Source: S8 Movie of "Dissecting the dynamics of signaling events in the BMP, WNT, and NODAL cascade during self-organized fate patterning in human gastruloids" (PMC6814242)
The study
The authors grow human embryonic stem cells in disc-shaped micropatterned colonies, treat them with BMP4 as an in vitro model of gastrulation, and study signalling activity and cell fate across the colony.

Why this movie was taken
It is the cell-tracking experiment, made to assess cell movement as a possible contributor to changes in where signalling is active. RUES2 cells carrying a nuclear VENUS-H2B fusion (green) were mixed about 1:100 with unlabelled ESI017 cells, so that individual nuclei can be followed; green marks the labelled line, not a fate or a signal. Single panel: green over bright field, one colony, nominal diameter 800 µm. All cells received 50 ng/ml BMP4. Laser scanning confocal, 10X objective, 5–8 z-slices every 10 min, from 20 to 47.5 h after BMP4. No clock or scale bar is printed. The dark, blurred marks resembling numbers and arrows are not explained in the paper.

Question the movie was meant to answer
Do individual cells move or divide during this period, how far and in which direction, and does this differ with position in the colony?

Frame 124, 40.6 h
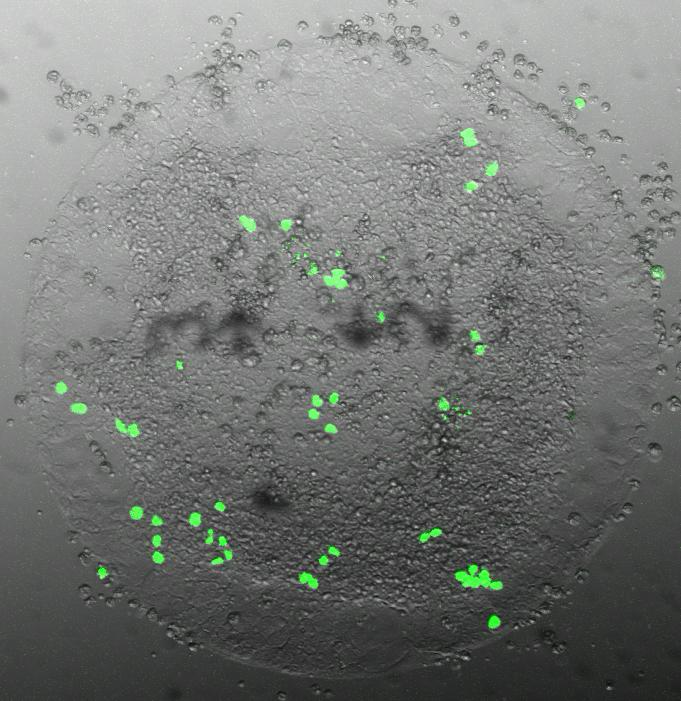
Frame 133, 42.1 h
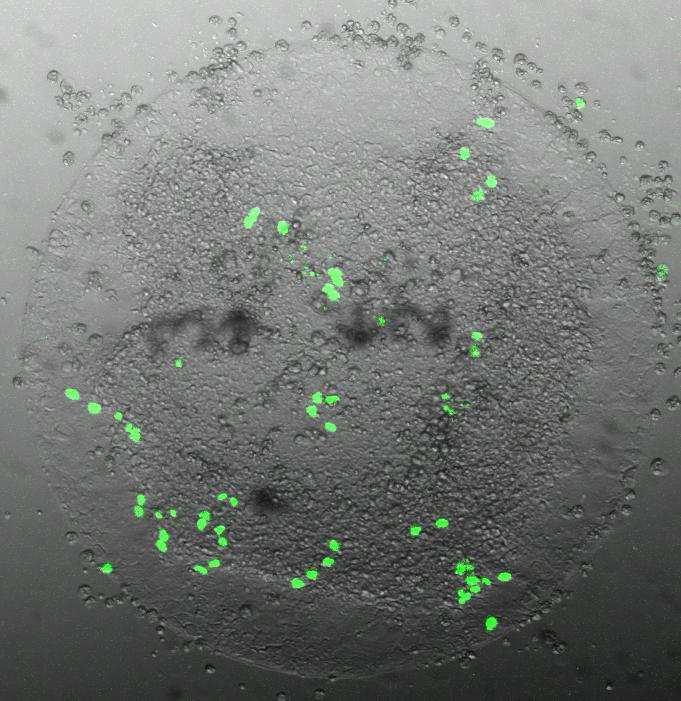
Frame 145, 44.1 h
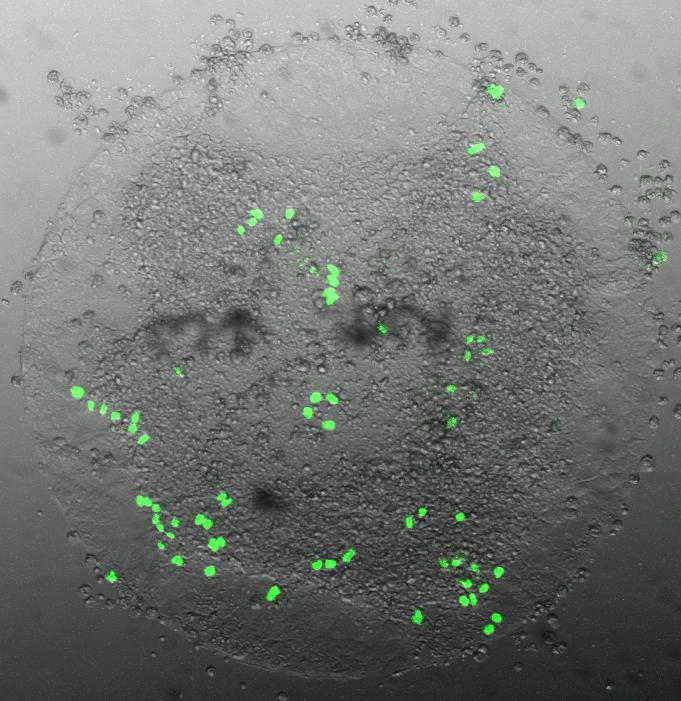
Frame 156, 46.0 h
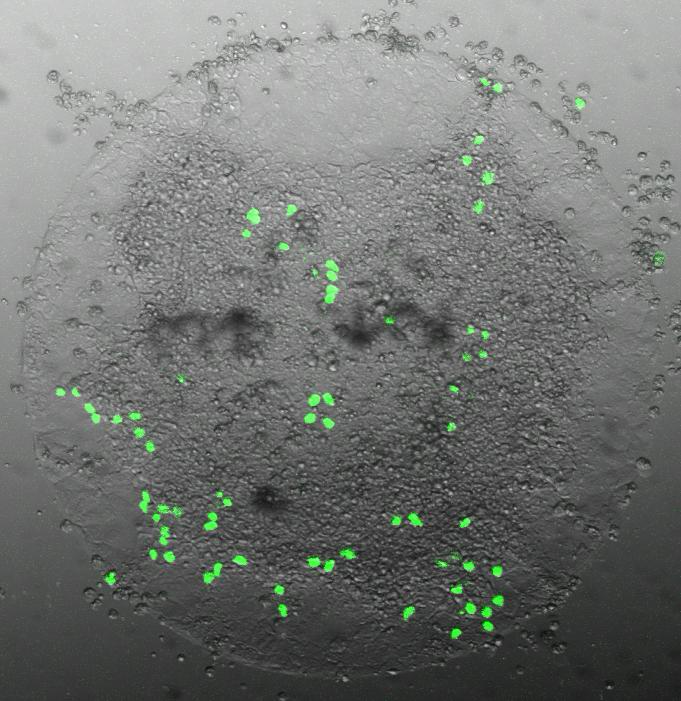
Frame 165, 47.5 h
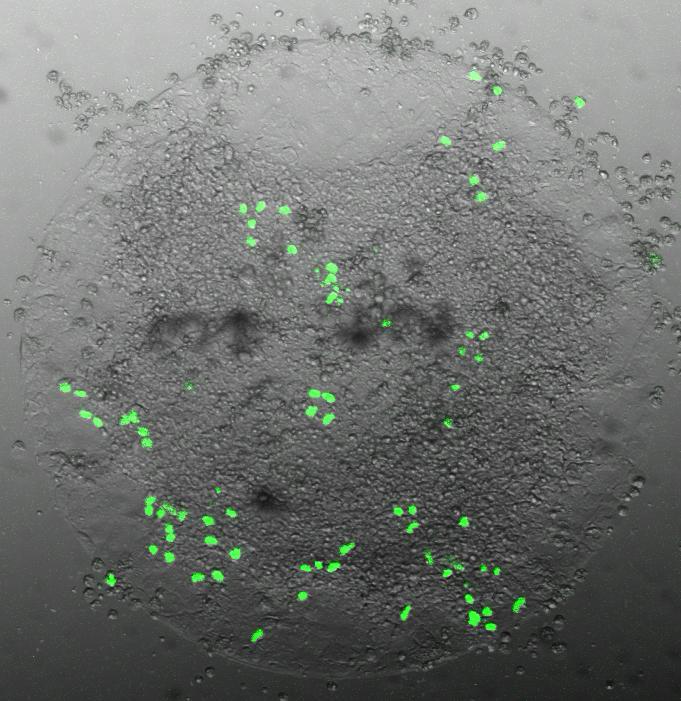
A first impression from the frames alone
The flat margin is not a ring: a broad smooth cap forms, bordered by strings of rounded cells. A circular pattern should give a margin of even width. By 42-47.5 h a broad smooth cap indents the rough interior at the top, another smooth crescent lies at the bottom, and dense rough lobes lie to either side. Rounded cells form two short inward-running strings flanking the upper cap, while its surface is almost free of them. The upper-right labelled clone becomes a radial file along one flank. The strings may collect in grooves or at a boundary where cells are extruded. The cap could be a fate domain that expanded unevenly, or a region where thick tissue retracted.

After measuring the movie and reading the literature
Uneven smooth cap in one gastruloid's outer band
In this one disc of stem cells the flat outer band is about twice as wide at the top as elsewhere, and the paper's own stained image of the same disc shows a matching gap in the mesoderm ring, with few nuclei, although the passages of text that I read do not mention it.

Not tested, and needed for the wider claims: tissue height, further fate markers, replicate bright-field colonies, and the first 20 hours of this colony. What follows concerns one colony.

Human stem cells on a disc, given BMP4, are usually described as forming rings: an outer CDX2+ band, a BRA+ ring and a centre. The first reader saw that here the outer smooth band is not a ring, and that is right. Late in the movie, smooth margin is about 136 µm deep in two top sectors of 18, against a median of 70. The difference is made during the movie: the top deepens from about 100 to 142 µm between 33 and 45 h, while two flanking sectors narrow. Other flank sectors change less tidily, and at 33 h other parts were equally wide. The bottom crescent is much less marked.

The strings are only partly as described. The left cluster was there from the start; the right one thickens, though the detector may inflate this. They need not be extrusion sites. The upper-right clone does stretch along the flank, because one of its cells travels from about 73 to 6 µm from the edge in some four hours.

What is the cap? Fig 4C is the same colony, fixed afterwards. At the cap there is a gap in BRA with few nuclei, bright CDX2 at the rim and dimmer CDX2 inside, flanked by BRA+ lobes. The idea of an unevenly shaped fate domain is supported in position. Because CDX2 is weak inside, its exact fate is open, and retraction of thick tissue is neither shown nor excluded: no labelled cell lies in the cap.

Uneven margins seem ordinary. All four margin-forming beta-catenin movies opened show one, three of them judged by eye, as do other stained colonies. With BMP signalling blocked from the start no clear margin forms. A cap this large is repeated in none of the four.

I tested one cause. Some colonies pull off part of the disc early and re-cover it. In S7 the last re-covered sector became the widest margin; S12 and S15 showed no relation. An early bias in the main movie's own margin is weak: present at 33 h, not at 30 h.

The source pictures the feature in Fig 4A and 4C but reports radial averages, which hide it. I score it as real, already visible in the source, and of modest interest: a caution against treating every such colony as a set of rings.

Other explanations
1. Legacy of early retraction: colonies in S7, S12 and S9 pull off parts of the disc early and re-cover them. For: 1 of 3 usable movies, S7, r=0.37, above every circular shift but driven by one sector; its late margin intensity did not follow (r=-0.18). Against: S12 r=-0.02; S15 r=0.08 with hardly any retraction yet uneven by eye. The main movie starts at 20 h, so this cannot be tested there. About 20% as a contributor.
2. Uneven seeding or a pattern defect at the top: the top looked smooth at 20 h and is sparse at the end. A round, complete rim argues against a pattern defect; seeding is not excluded. About 35% as a contributor.
3. Retraction of thick tissue: the boundary moves in by about 40 µm from frame 80 to 154, which this predicts. In the one neighbouring clone movement was mixed: start 107-110 µm from the edge, end 2, 4, 62, 92, 115 and 126. Fig 4D shows net inward motion of outer cells. Neither shown nor excluded; about 25%.
4. Strings as extrusion sites or groove collections: the left cluster is present from the start and loose cells crowd the rim, so gathering of pre-existing loose cells is simpler (about 60%); extrusion about 25%. No test separates them.
5. Lighting or focus artefact: under 3%, given within-sector measurement and Fig 4C.

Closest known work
PMC6814242 (source; opened by keyword, figures viewed) is the nearest: same colony, same BRA notch pictured, not discussed in the passages read. What is left as new is only the timing from one movie.
PMC9106331 (opened by keyword): BMP4 micropatterns; mentions variation with cell line and initial density; nothing on angular unevenness in the passages returned.
PMC7728446 (opened by keyword): BMP4 micropatterns, radial arrangement; searched terms returned nothing on uneven margins.
PMC4585749 (abstract opening only): differentiation band of constant width across hESC colonies; differs, as width here varies twofold within one disc.
PMC6176930 (abstract opening only): asymmetric brachyury in confined mouse ES cultures; different species and trigger.

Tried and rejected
Texture divided by local brightness exaggerated roughness in the dark lower half, so it was replaced by within-sector measurement. Retraction legacy: positive in S7 only, null in S12 and S15; S9 has no margin, so its width values are meaningless and not a fair negative control. Widths in S12 and S15 jump between neighbouring angles, so their variation figures are not used as evidence. Rounded-cell counts near the lobes were discarded. Figure pixels could not be loaded into scripts, so the Fig 4C match is by eye.

